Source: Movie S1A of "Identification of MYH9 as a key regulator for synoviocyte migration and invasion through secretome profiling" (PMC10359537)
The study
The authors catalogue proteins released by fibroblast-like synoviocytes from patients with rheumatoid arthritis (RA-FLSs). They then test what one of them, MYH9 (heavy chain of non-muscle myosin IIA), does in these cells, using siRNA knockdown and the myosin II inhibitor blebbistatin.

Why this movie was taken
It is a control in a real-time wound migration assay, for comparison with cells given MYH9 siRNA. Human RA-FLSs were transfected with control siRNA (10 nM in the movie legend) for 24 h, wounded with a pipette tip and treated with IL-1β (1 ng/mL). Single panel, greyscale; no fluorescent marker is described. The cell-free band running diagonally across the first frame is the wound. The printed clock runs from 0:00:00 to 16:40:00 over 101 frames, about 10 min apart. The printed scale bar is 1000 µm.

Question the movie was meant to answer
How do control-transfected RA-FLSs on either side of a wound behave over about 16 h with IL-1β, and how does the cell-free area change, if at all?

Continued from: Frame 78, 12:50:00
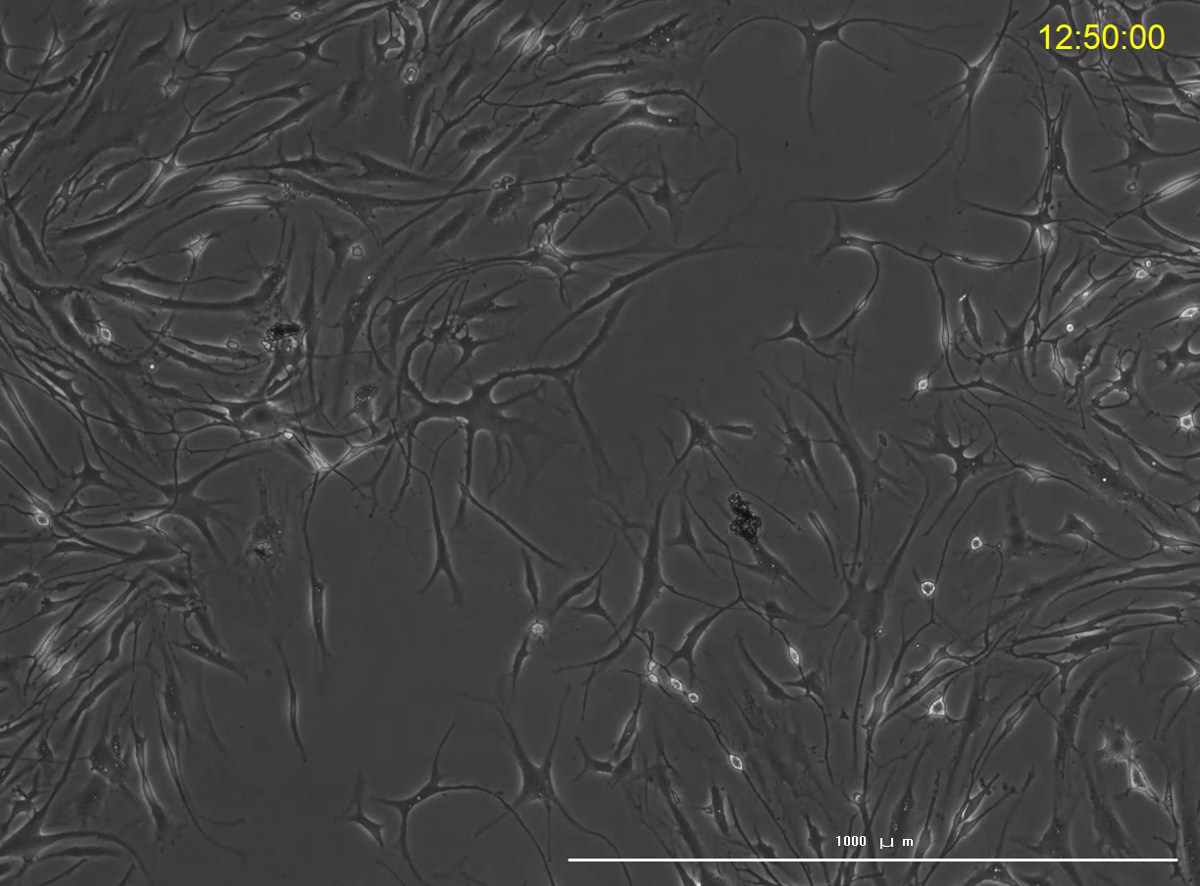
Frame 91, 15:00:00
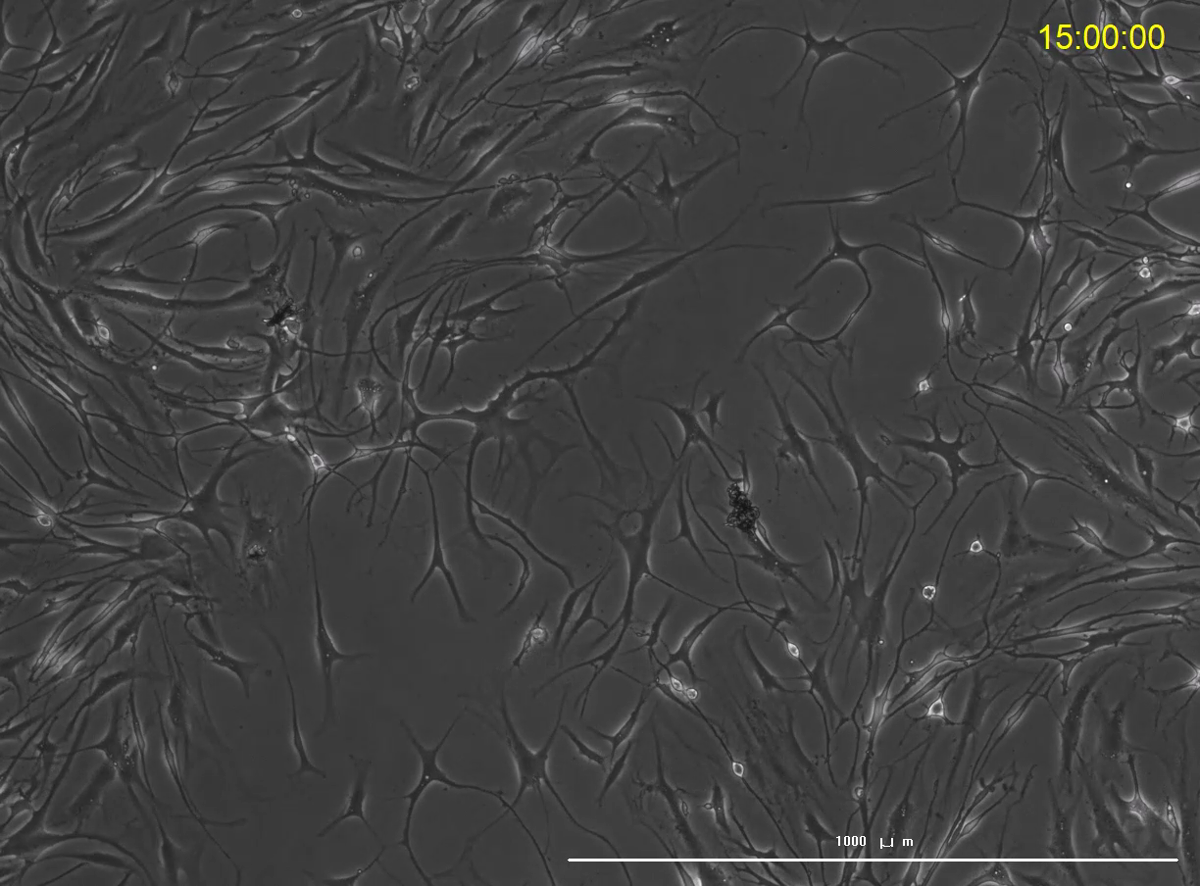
The fibroblasts are still colonising the gap one by one, and their processes now nearly bridge or overlap in mid-wound. From the opposite margin, two spindle cells carry their bodies about 70 µm forward on long, thin tails; one widens into a three-pointed front, so actin-driven protrusion and body traction are keeping pace there. Facing them, a cell near the debris moves its broad body by a similar distance into the narrowest part of the gap. Higher up, a spindle cell shortens its long tail and moves only slightly, probably because rear adhesions are releasing. The large branched cell remains nearly stationary, its tensed arms apparently holding it rather than advancing it.

Deep behind the lower margin, both products of the recent split have spread, one very flat and the other star-shaped, which makes division there firm. Nearby compact, bright cells stay unchanged, so they are not rounding for mitosis. Wide pockets of bare substrate persist above and below the bridge, so closure remains incomplete.

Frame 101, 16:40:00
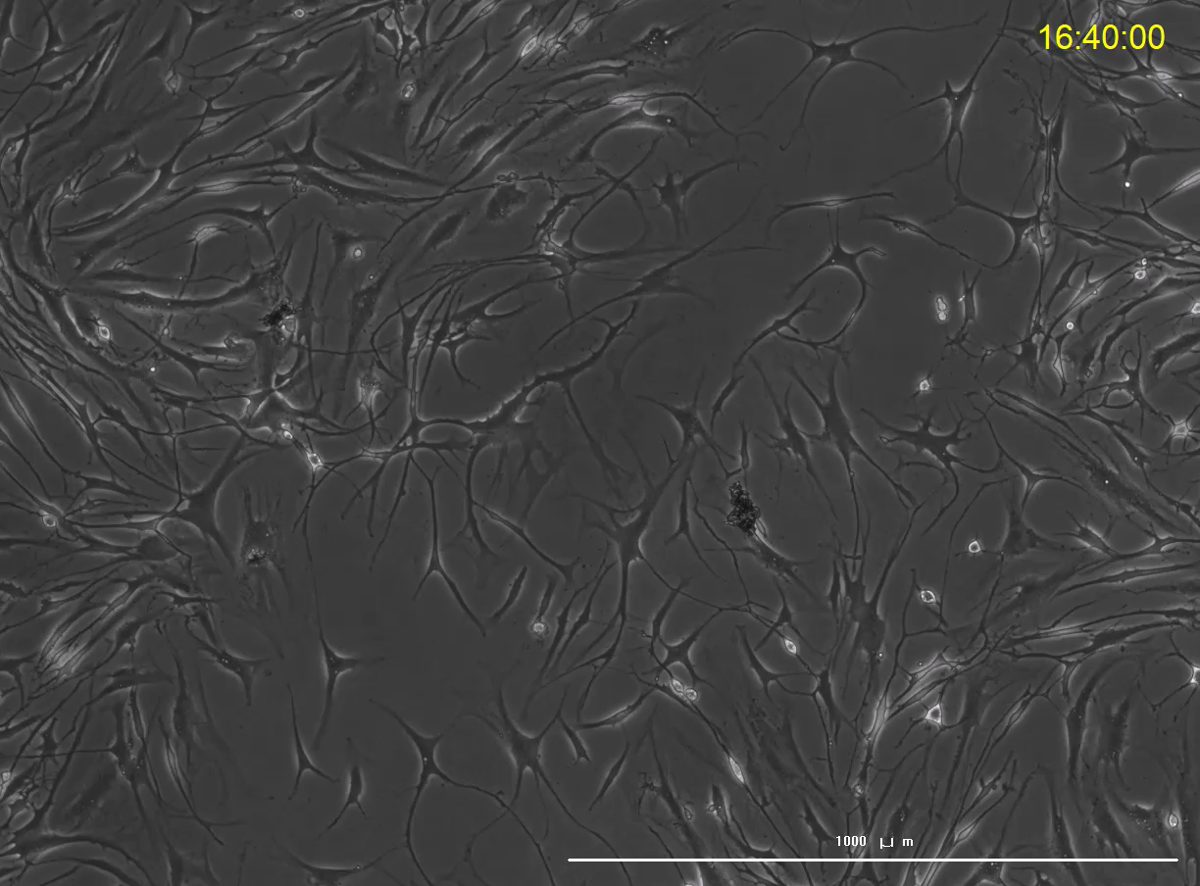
The fibroblasts end the recording still migrating individually, leaving the wound bridged in its middle but not closed. The two spindle cells that had advanced on long tails from the opposite margin now shorten those tails while their bodies move little, so rear release is catching up with earlier forward movement. Adhesion turnover and actomyosin contraction probably drive this. Higher in the gap, a slender spindle cell shifts roughly 50 µm inward as its trailing end shortens.

Near the upper part of the lower margin, a long spindle cell rounds by 16:00 and reels in its process, whose tip swells into a bright bulb at 16:10. Only at 16:30 does the rounded body itself cleave into two similar bodies, with the bulb still attached to one. This is probably another division, but neither body has spread. Deeper in the layer, a compact, bright cell that had been unchanged for hours begins to lengthen between two opposing arms, so it is alive and its rounding is at least partly reversible.

Crawling and added cells have thus repopulated most of the gap over 16 h, leaving roughly 15 to 25% of the original open substrate in pockets either side of the bridge. This is the baseline; alone, it cannot isolate the contribution of MYH9 or IL-1β.

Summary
Synovial fibroblasts repopulate a wound as individual crawling cells while some of them divide. Each crawling cell extends a process, attaches it, pulls its body forward and releases its tail. Actin assembly, integrin adhesions and myosin IIA contraction probably drive this cycle, but none is labelled here.

At 0:00 a nearly empty gap of about 500 µm separated two loose margins. Until about 2:30 the cells mainly spread and probed. From 4:10 some bodies crawled with trailing tails, and by 6:20 both sides were advancing, unevenly. At 8:30 leading processes in mid-wound were roughly 150 µm apart and the open substrate was down to a little over half. By 12:50 processes almost met, and by 15:00 they nearly bridged or overlapped. Late tail shortening suggested rear release was catching up with earlier advance.

Cells also divided on both sides of the wound, from 4:10 onward: about 15 cells rounded up and became pairs, some at the margin and some deep in the layer, and most pairs were seen to spread. One was the cell that had carried a round body into the gap, which cleaved at 7:40 and left two cells there. The last pair (16:30) remained unconfirmed. At 16:40 scattered cells bridged mid-wound, with bare pockets on either side.

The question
The movie answers the question clearly for this field. Control-transfected RA-FLSs entered the wound from both sides, and the cell-free area shrank substantially but did not disappear. Measured as smooth, cell-free patches, which misses small spaces between cells, the gap was about 86–89% of its starting area at 2:30, 51–57% at 8:30, 30–34% at 12:50 and 14–23% at 16:40.

It answers only partly how much of the closure is migration: crawling is visible throughout, but division also added cells, including cells inside the gap. In the movie matched by file order to MYH9 siRNA with IL-1β, the same measure left about 44–48% open at the end, so the control field closed further. One field of each shows no variability, and neither tests IL-1β. That needs replicate fields and unstimulated controls.

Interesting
1. Division occurred on both sides, near and far from the wound, so proliferation may inflate apparent migration. I am confident that division occurred, but unsure how much it contributed. IL-1β has been reported to increase synoviocyte proliferation (cited in PMC5859417), and myosin IIA can itself contribute to cytokinesis (PMC11395477), so both the stimulus and an MYH9 knockdown could change cell number as well as motility. Tracking nuclei with and without a proliferation blocker, and with and without IL-1β, would separate them.

2. Several compact, bright cells behind the lower margin persisted for hours without dividing. One, a small ring from about 2:00 to the end, never re-spread; another contracted early and then re-spread; a third stayed compact from about 6:20 and began to lengthen only at the end. They may be contracted, weakly adherent, stressed or, for the ring, dying, perhaps after transfection. Their persistence is fairly clear; the cause is a guess. Viability and adhesion markers, untransfected controls and blebbistatin would help.

3. Margin cells differed in mobility: a large branched cell with concave arms gained little ground from 8:30 to 16:40 while neighbours crawled. Strong adhesion balanced by contraction may hold it in place. The immobility is clear, but the mechanism is uncertain. Traction-force microscopy with paxillin and myosin IIA imaging, followed by laser cutting of an arm, would test this.

